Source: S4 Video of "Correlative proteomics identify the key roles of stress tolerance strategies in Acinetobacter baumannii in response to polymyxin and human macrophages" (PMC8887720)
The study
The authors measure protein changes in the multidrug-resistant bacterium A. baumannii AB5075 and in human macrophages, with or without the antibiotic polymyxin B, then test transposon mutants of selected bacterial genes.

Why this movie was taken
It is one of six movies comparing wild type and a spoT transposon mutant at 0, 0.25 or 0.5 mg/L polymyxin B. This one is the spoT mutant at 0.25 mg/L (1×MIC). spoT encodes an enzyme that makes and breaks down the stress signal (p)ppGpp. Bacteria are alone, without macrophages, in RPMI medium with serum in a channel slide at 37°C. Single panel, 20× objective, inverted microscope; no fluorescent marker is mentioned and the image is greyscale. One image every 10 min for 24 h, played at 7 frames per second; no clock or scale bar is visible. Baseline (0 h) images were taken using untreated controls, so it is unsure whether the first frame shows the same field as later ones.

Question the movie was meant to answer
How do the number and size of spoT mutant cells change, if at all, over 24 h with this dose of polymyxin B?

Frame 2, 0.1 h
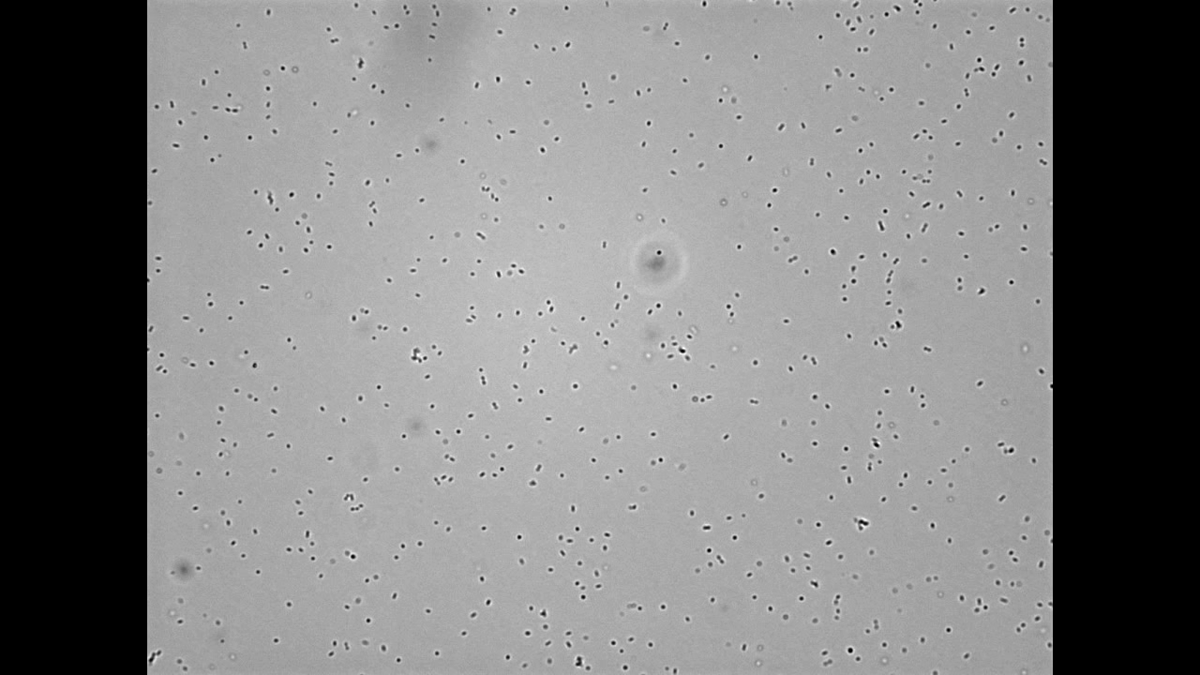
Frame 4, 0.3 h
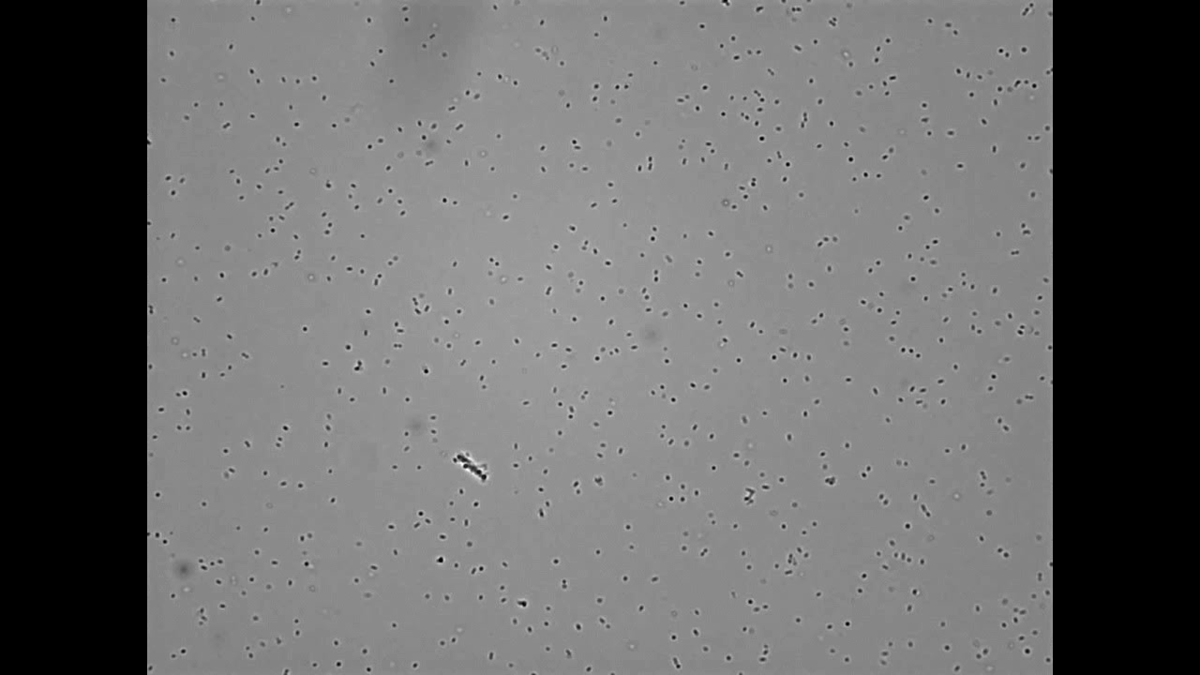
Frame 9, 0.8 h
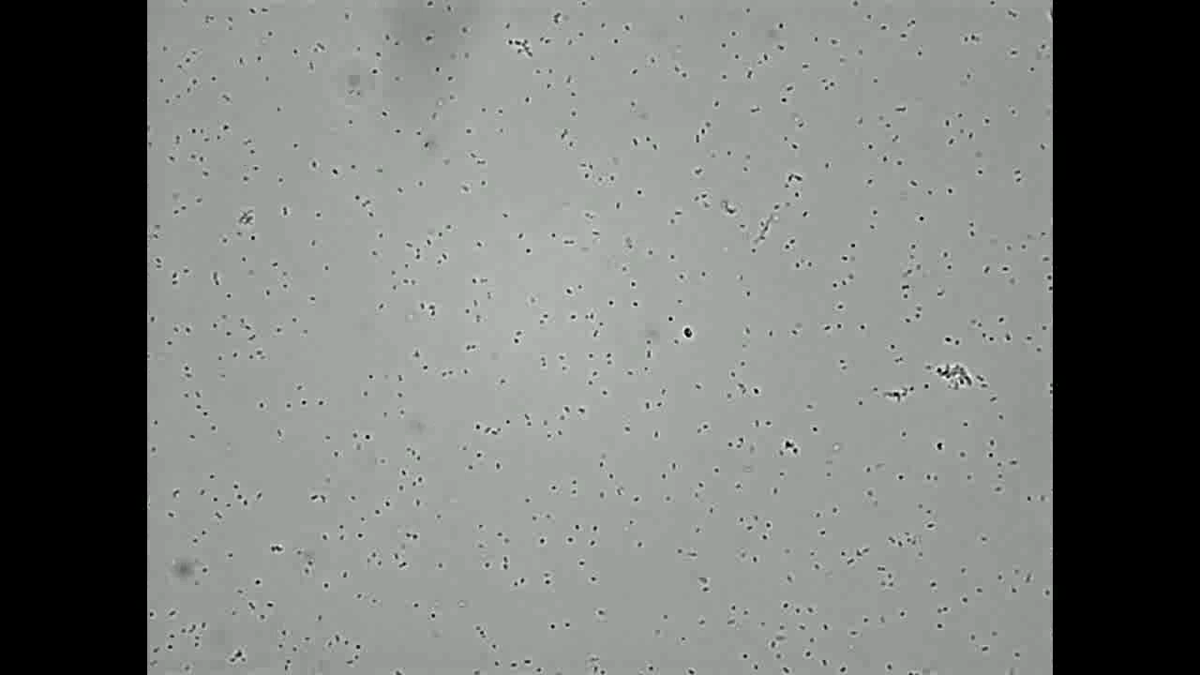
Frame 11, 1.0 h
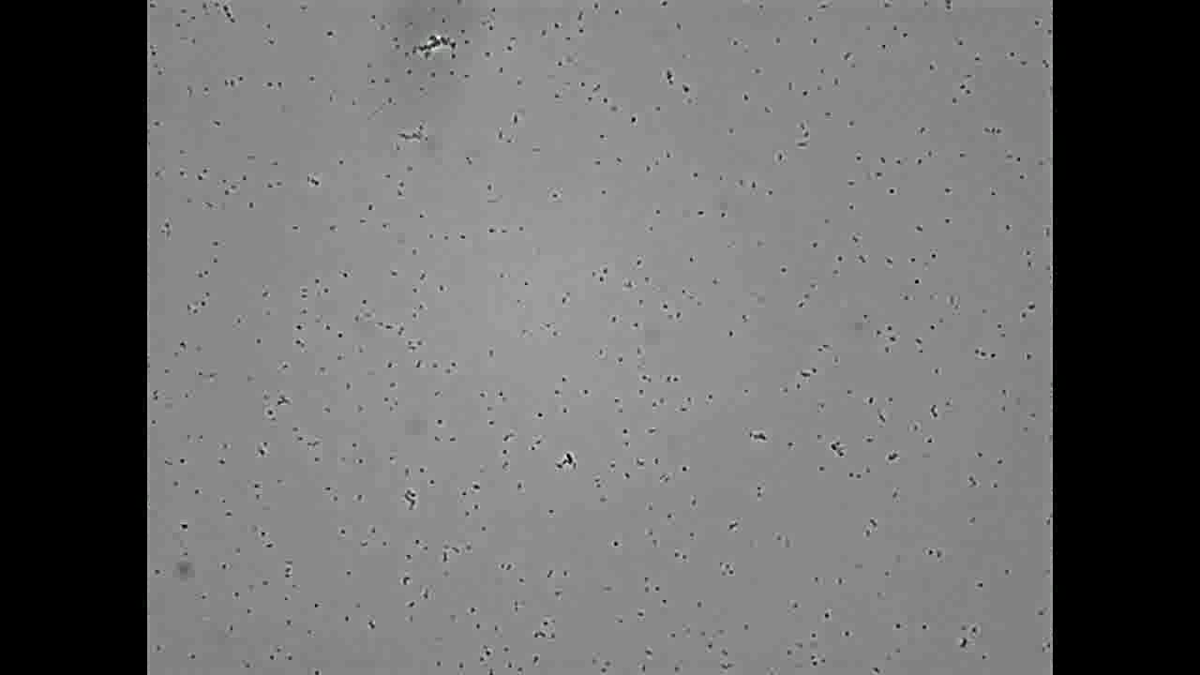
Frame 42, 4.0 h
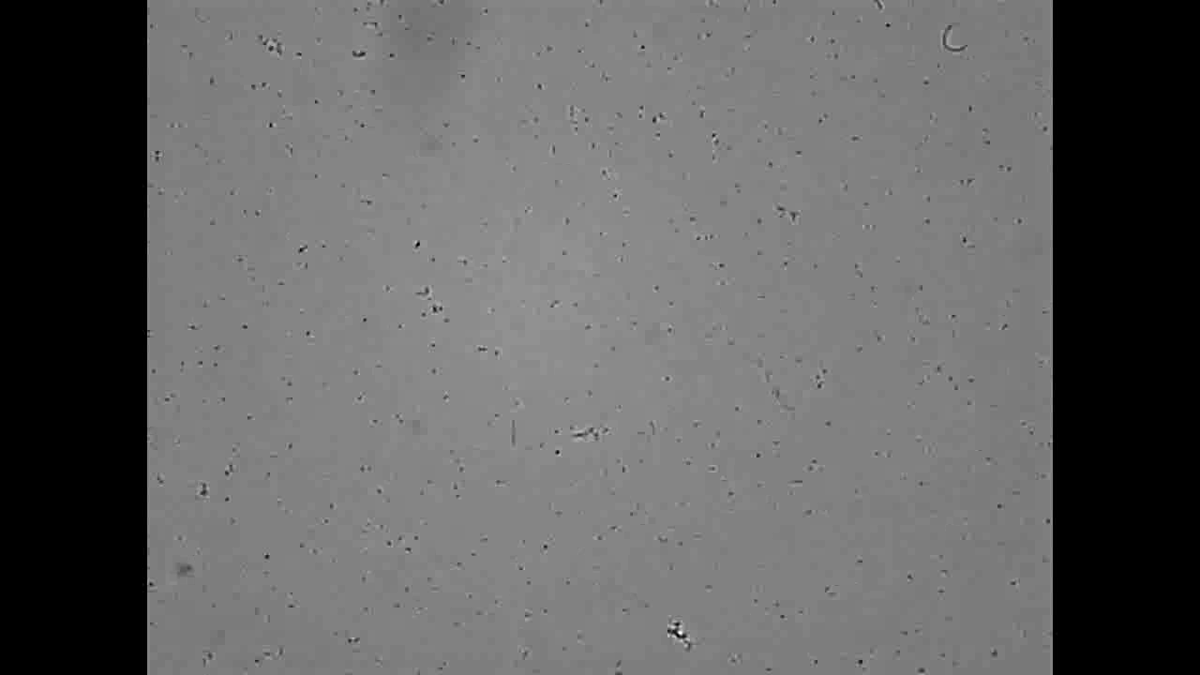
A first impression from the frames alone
SpoT mutant stands still for 24 h at 1×MIC with no late regrowth. The frames show short singles and pairs at about the starting density from 0.1 h to 24.0 h, with swings that follow focus and illumination. From the earlier comparison across movies, the untreated mutant rises about tenfold in roughly 3 h, and treated wild type fills its field from about 8.6 h. The missing piece is therefore recovery, not the initial stall. In this species SpoT is reported only to break down (p)ppGpp. My guess is that cells unable to clear the alarmone cannot leave arrest, but simple hypersusceptibility or a lower effective MIC would look the same. Each condition is a single movie.

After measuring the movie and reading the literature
Treated spoT mutant never regrows in 24 hours
In both posted movies of the spoT mutant with polymyxin B the bacteria never fill the view in 24 hours, while in both treated wild-type movies they do; the paper already plots this, and whether the mutant cells are dead or only paused was not tested in these movies.

What was not tested comes first: no movie carries a viability stain, and there are no colony counts or washout for this mutant alone at 0.25 mg/L, no mutant MIC found, and no complementation found. The cause of the missing recovery cannot be decided from the movies.

The observation holds. The spoT mutant at 1xMIC shows about 490 objects at the start and 614 at 24 h, with block averages of 528, 567 and 570 after 5 h. Dips follow blurred or block-compressed frames, and counts track contrast (r = 0.74). The same counter finds a tenfold rise in the untreated mutant in 4 h, and regrowth of treated wild type from about 9 h at 1xMIC and 5-6 h at 2xMIC. No late regrowth therefore occurs in 2 of 2 treated spoT movies and does occur in 2 of 2 treated wild-type movies, each a single field.

Several measurements complicate it. At 2xMIC the mutant's count goes from 305 to 193 to 691 by 5 h and back to 507 at 24 h, with counts tightly tied to contrast (r = 0.95). Cells are not followed individually: positions a few frames apart match at chance. Clumps grow more numerous and could hide some division. In wild type at 1xMIC the recovery enters as a dense front from the top edge at 8.6 h and crosses by about 9.4 h, so what a field shows can depend on survivors elsewhere.

Death is the likeliest cause. At 4 mg/L the mutant falls to around or below detection at 1 and 5 h and reaches about 2 logs at 24 h, against 7-9 for wild type. At 0.25 mg/L with macrophages the text reports over 98% fewer viable mutants than wild type. Neither is the imaging condition. Cells fade over time, but wild type fades too before regrowing, so fading is not evidence of death.

The reader's alarmone idea has a sound premise: SpoT here is hydrolase-only and polymyxin B induces ppGpp. Yet no ppGpp was measured, and loss of RelA also increases killing. Since a spoT deletion could not be made later, this insertion may be partial or suppressed.

The paper plots the result in Fig 5 and states it in Results and Discussion. It is real and already published; only its mechanism is open.

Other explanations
1. Alarmone-locked arrest, the reader's idea (about 12%). For: A. baumannii SpoT is hydrolase-only (PMC9974481) and polymyxin B induces ppGpp in this species (PMC12742793); relA regrows to about 8 log by 24 h at 4 mg/L, spoT does not. Against: no ppGpp measured here; relA, lacking the main synthetase, is also killed more than WT; CFU show death at the higher dose. Needs a relA spoT double mutant, ppGpp and washout: none can be run here.
2. Fewer founders or chance in one field (about 15%). For: in S3 the recovery enters as a dense front at the top at 8.6 h and crosses by about 9.4 h, and in S5 density is uneven at 7.65 h (18, 21, 18, 8% cover in four bands), so a field can depend on distant survivors; spoT begins lower in Fig 5 and in CFU. Against: 2 of 2 treated spoT fields stay low; S5 WT starts at 455 objects, below spoT 1x at 490, yet fills.
3. Imaging failure hiding growth (under 3%): cells are resolved at 24 h and the counter finds confluence in 4 movies.
4. Second-site or polar effect of the insertion (about 5% as sole cause; could underlie any of these): a spoT single deletion could not be made and no complementation was found in the text searched.

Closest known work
PMC8887720 (source, opened): the same result from the same movies, plotted and discussed; nothing of the observation is left as new. PMC12742793 (opened in passages, 2025): nearest outside paper; polymyxin B induces ppGpp in A. baumannii and a spoT single mutant could not be made; no spoT regrowth assay seen. PMC9974481 (opened in passages): SpoT is a monofunctional hydrolase, tested partly in AB5075; no polymyxin regrowth test seen. PMC13595966 (opened in passages): AB5075 single-cell division under a polymyxin probe for 1 h; no spoT or ppGpp passages returned. PMC8366539 (opened by search terms): ppGpp-deficient strain and virulence; no colistin or polymyxin passages returned. PMC8698368 (abstract only): dksA and susceptibility. PMC9022032 (abstract only): regrowth under colistin linked to heteroresistance in Klebsiella. Left open: only the untested mechanism.

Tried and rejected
Growth hidden by focus: rejected, since the same counter finds growth in 4 of 4 comparison movies. Individual cells sitting still: not supported, persistence at chance, but the test has no positive control. Fading and shrinking as proof of death: rejected, WT contrast also falls before it regrows. Clump enlargement as proliferation: not settled; free counts stay flat and clumps move between frames, so accretion is the simpler reading (inference). A check returned nothing and a check printed no counts; a check replaced both.

